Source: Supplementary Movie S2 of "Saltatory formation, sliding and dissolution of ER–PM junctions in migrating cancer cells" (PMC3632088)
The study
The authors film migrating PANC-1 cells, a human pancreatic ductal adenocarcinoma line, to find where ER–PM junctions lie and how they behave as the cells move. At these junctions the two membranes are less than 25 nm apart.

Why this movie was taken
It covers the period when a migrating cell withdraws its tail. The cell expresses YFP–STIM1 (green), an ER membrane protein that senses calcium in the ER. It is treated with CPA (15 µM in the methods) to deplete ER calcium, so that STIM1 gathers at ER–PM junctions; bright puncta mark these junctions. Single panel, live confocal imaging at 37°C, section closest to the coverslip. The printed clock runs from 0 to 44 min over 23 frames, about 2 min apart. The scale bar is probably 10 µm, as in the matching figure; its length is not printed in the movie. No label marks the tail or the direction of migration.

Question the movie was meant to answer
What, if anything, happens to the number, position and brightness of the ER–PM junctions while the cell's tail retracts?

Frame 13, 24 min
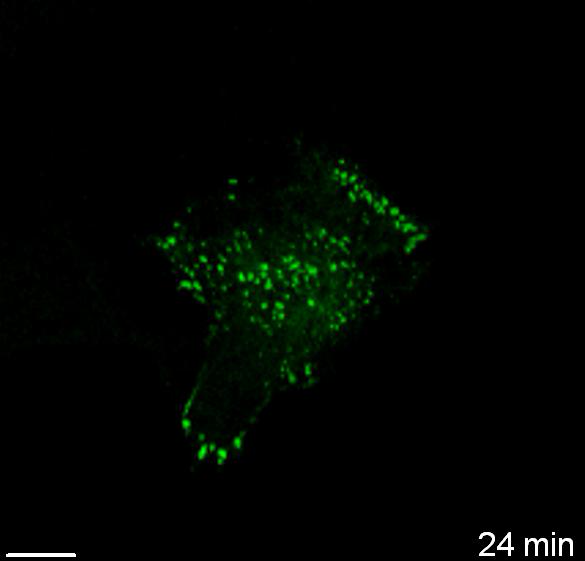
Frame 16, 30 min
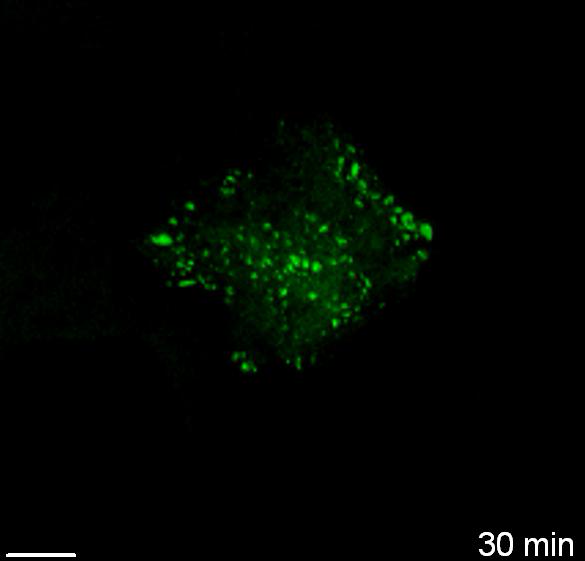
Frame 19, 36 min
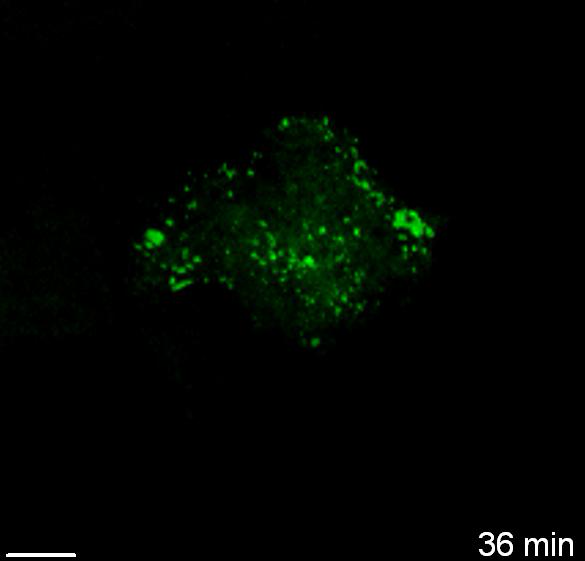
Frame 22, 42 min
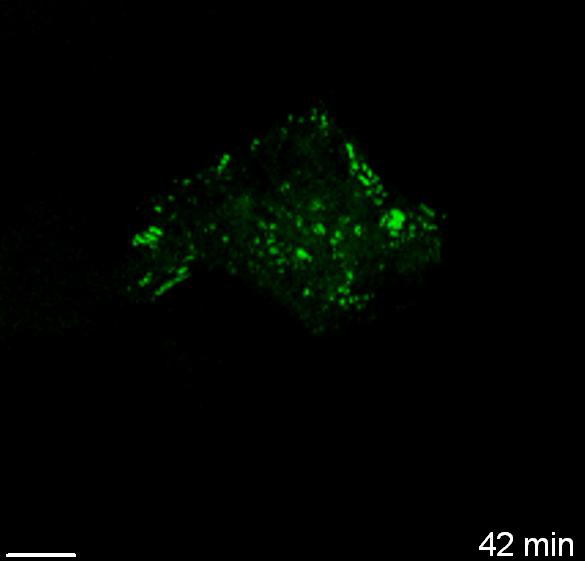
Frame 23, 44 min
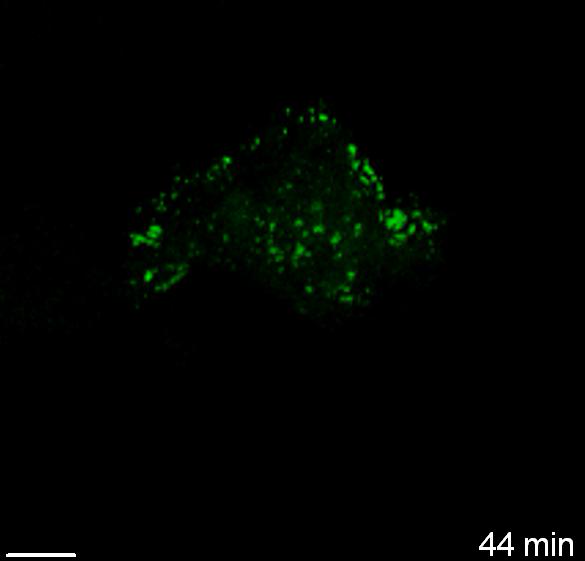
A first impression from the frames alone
The lateral corners take on the bright-junction signature of the former tail tip. Seen: after release, scattered puncta at both corners gather into large bright groups, one becoming a patch several times larger than ordinary puncta. Inference: once the tail lets go, load may shift to the corners, and junctions may gather wherever the cell is then anchored. If so, large clusters would report load-bearing sites, and a corner could be the next place to retract. One corner later gains puncta outside its patch, which argues that it is still spreading, so the analogy is incomplete.

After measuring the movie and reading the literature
Corner junction patches do not foretell retraction
In one crawling cancer cell filmed through one tail release, bright groups of membrane junctions gathered at both side corners, but the build-up had begun before the tail let go, and the corner with the larger patch kept advancing while the other one retracted.

Load, the heart of the proposed explanation, could not be tested: neither movie has a force, adhesion or actin marker, and there is no cell without a release. What follows is one cell and one tail release.

The bright YFP-STIM1 groups are real at both lateral corners. The right group grew from 127 px at frame 13 to 365 at frame 14 and 625 at frame 18, while median central puncta covered 21-43 px; the left reached 302 px. Saturation is almost absent, and the gain is mainly in area.

The order of events is less favourable. The tail signal collapses between frames 14 and 16. By then the right corner had already climbed from 3% to 17% of the bright signal, as a frontal row of puncta assembled. Against my reading, absolute signal then nearly doubled at both corners by frame 19. Some of the later rise in share is only the loss of the tail from the total.

The other movie holds the follow-up. S2 is S1 frames 128-150 turned 90 degrees clockwise (correlation at least 0.944 in 7 of 7 frames), so it is not an independent repeat. The corner with the giant patch loses it within about 10 min of its peak and keeps moving outwards for about an hour, with large groups reappearing there by eye. The left corner, with the smaller patch, does retract 10-34 min after S2 ends; it still held a 141 px group at S1 frame 150, which had broken into small puncta before the corner withdrew. So 1 of 2 corners fits the forecast, and the larger patch does not.

Edge groups of at least 150 px occur in 126 of the first 200 S1 frames, 94 of them before this release. The edge beside them later retracted in 20% of cases over 20 min and 31% over 40 min, against 30% and 46% of the whole boundary and 25% and 42% beside small puncta. The frames are correlated, the groups are not only at corners, and other releases were not annotated. This speaks against a strong link with retraction in this cell, not against load.

The simplest reading is what the source already describes: junctions form behind the advancing edge, near actin and focal adhesions, and here sometimes crowd together. Later work ties contacts to adhesions before disassembly. Another study finds large contacts at the back and retraction when contacts are induced at the front, which points the other way from my result. The patches are unremarked in the paper, although visible in Figure 1B. What is left as new is a small detail: the size and timing of two corner patches around one release.

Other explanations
(1) Load shifts to the corners on release and junctions gather there: about 17%. For: absolute bright signal nearly doubles at both corners between frames 13 and 19. Against: build-up begins before release; the right patch disperses within about 10 min of its peak; large edge groups are common at other times in S1, although some of those could follow releases that I did not annotate. Force was not measured, so a transient load pulse is not excluded. (2) A patch marks the next corner to retract: about 4%. For: the left corner retracted 10-34 min after S2 ends, with a 141 px group at S1 frame 150. Also, by eye, upper corners at S1 frames 190-212 still carry bright groups and are gone by 218; I could not establish whether one descends from the right corner. Against: the larger right patch's corner advanced for about an hour; the left group had broken into small puncta by S1 frames 155-163; large groups showed no excess of retraction. So 1 of 2 corners fits, and the larger patch is the one that does not. (3) Focus, gain or saturation artefact: about 2%. Against: persistence over 8 frames, almost no saturated pixels, central puncta not brightening with it. (4) STIM1 freed from the tail is recycled to the corners: about 2%. For: timing. Against: the tracked tail puncta in Figure 1B vanish on the way, and the right build-up starts earlier; bulk STIM1 exchange is untested.

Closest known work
Nearest: PMC3632088 (source, opened): same cell; front clusters near adhesions and actin, tail dissolution. Left as new: only the size and timing of two transient corner patches around one release. PMC4785603 (passages opened): same cell line; STIM1-competent junctions sit at the leading edge near focal adhesions; no tail-release dynamics. PMC10917420 (passages opened): in Caco-2 cells MAPPER-marked contacts anchor at focal adhesions, preferentially in the 10 min before disassembly; this concerns single adhesions, not large patches, and leaves a link between contacts and adhesion turnover possible here. PMC7159923 (passages opened): STIM1/Orai1 channels cluster near focal adhesions and calcium entry drives disassembly; no corner patches. PMC11236710 (passages opened): contacts, including large ones, are denser at the back, and inducing contacts at the front makes it retract; this points against my reading, since here the edge beside large STIM1 groups did not retract more often (different marker, store-depleted cell). PMC5988567, PMC12494029 and PMC8112686 (search abstracts only): adhesive force, without ER junctions.

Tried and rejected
Early matching of S2 to S1 failed through a timeout or through taking scale from the printed bars; scanning rotation and scale solved it. The fitted scale of 0.64 disagrees with the drawn bars' ratio (28 px to 70 px, 0.4), so both bars cannot be 10 um as measured in the decoded files; sizes are kept in pixels. A corner-angle detector was discarded: its mask took in dim neighbouring cells (about 33,000 px in some frames) and missed the known patch. Its outputs, not used, were a median corner enrichment of 0.61 (no general corner enrichment) and rank correlations of corner signal with edge movement of 0.00 to 0.20. The replacement finds the known patch (262, 342 and 293 px at S1 frames 144-146). Its tip positions after frame 180, and all bottom-tip values, jump between lobes or mask fragments, so only the top tip to frame 178 is used and the left corner's fate is read by eye. Groups of 150 px or more reappear in S1 at frames 156-166, and by eye some lie at the same advancing top corner, so dispersal was not final. Two-minute sampling cannot tell whether puncta merged or formed anew.

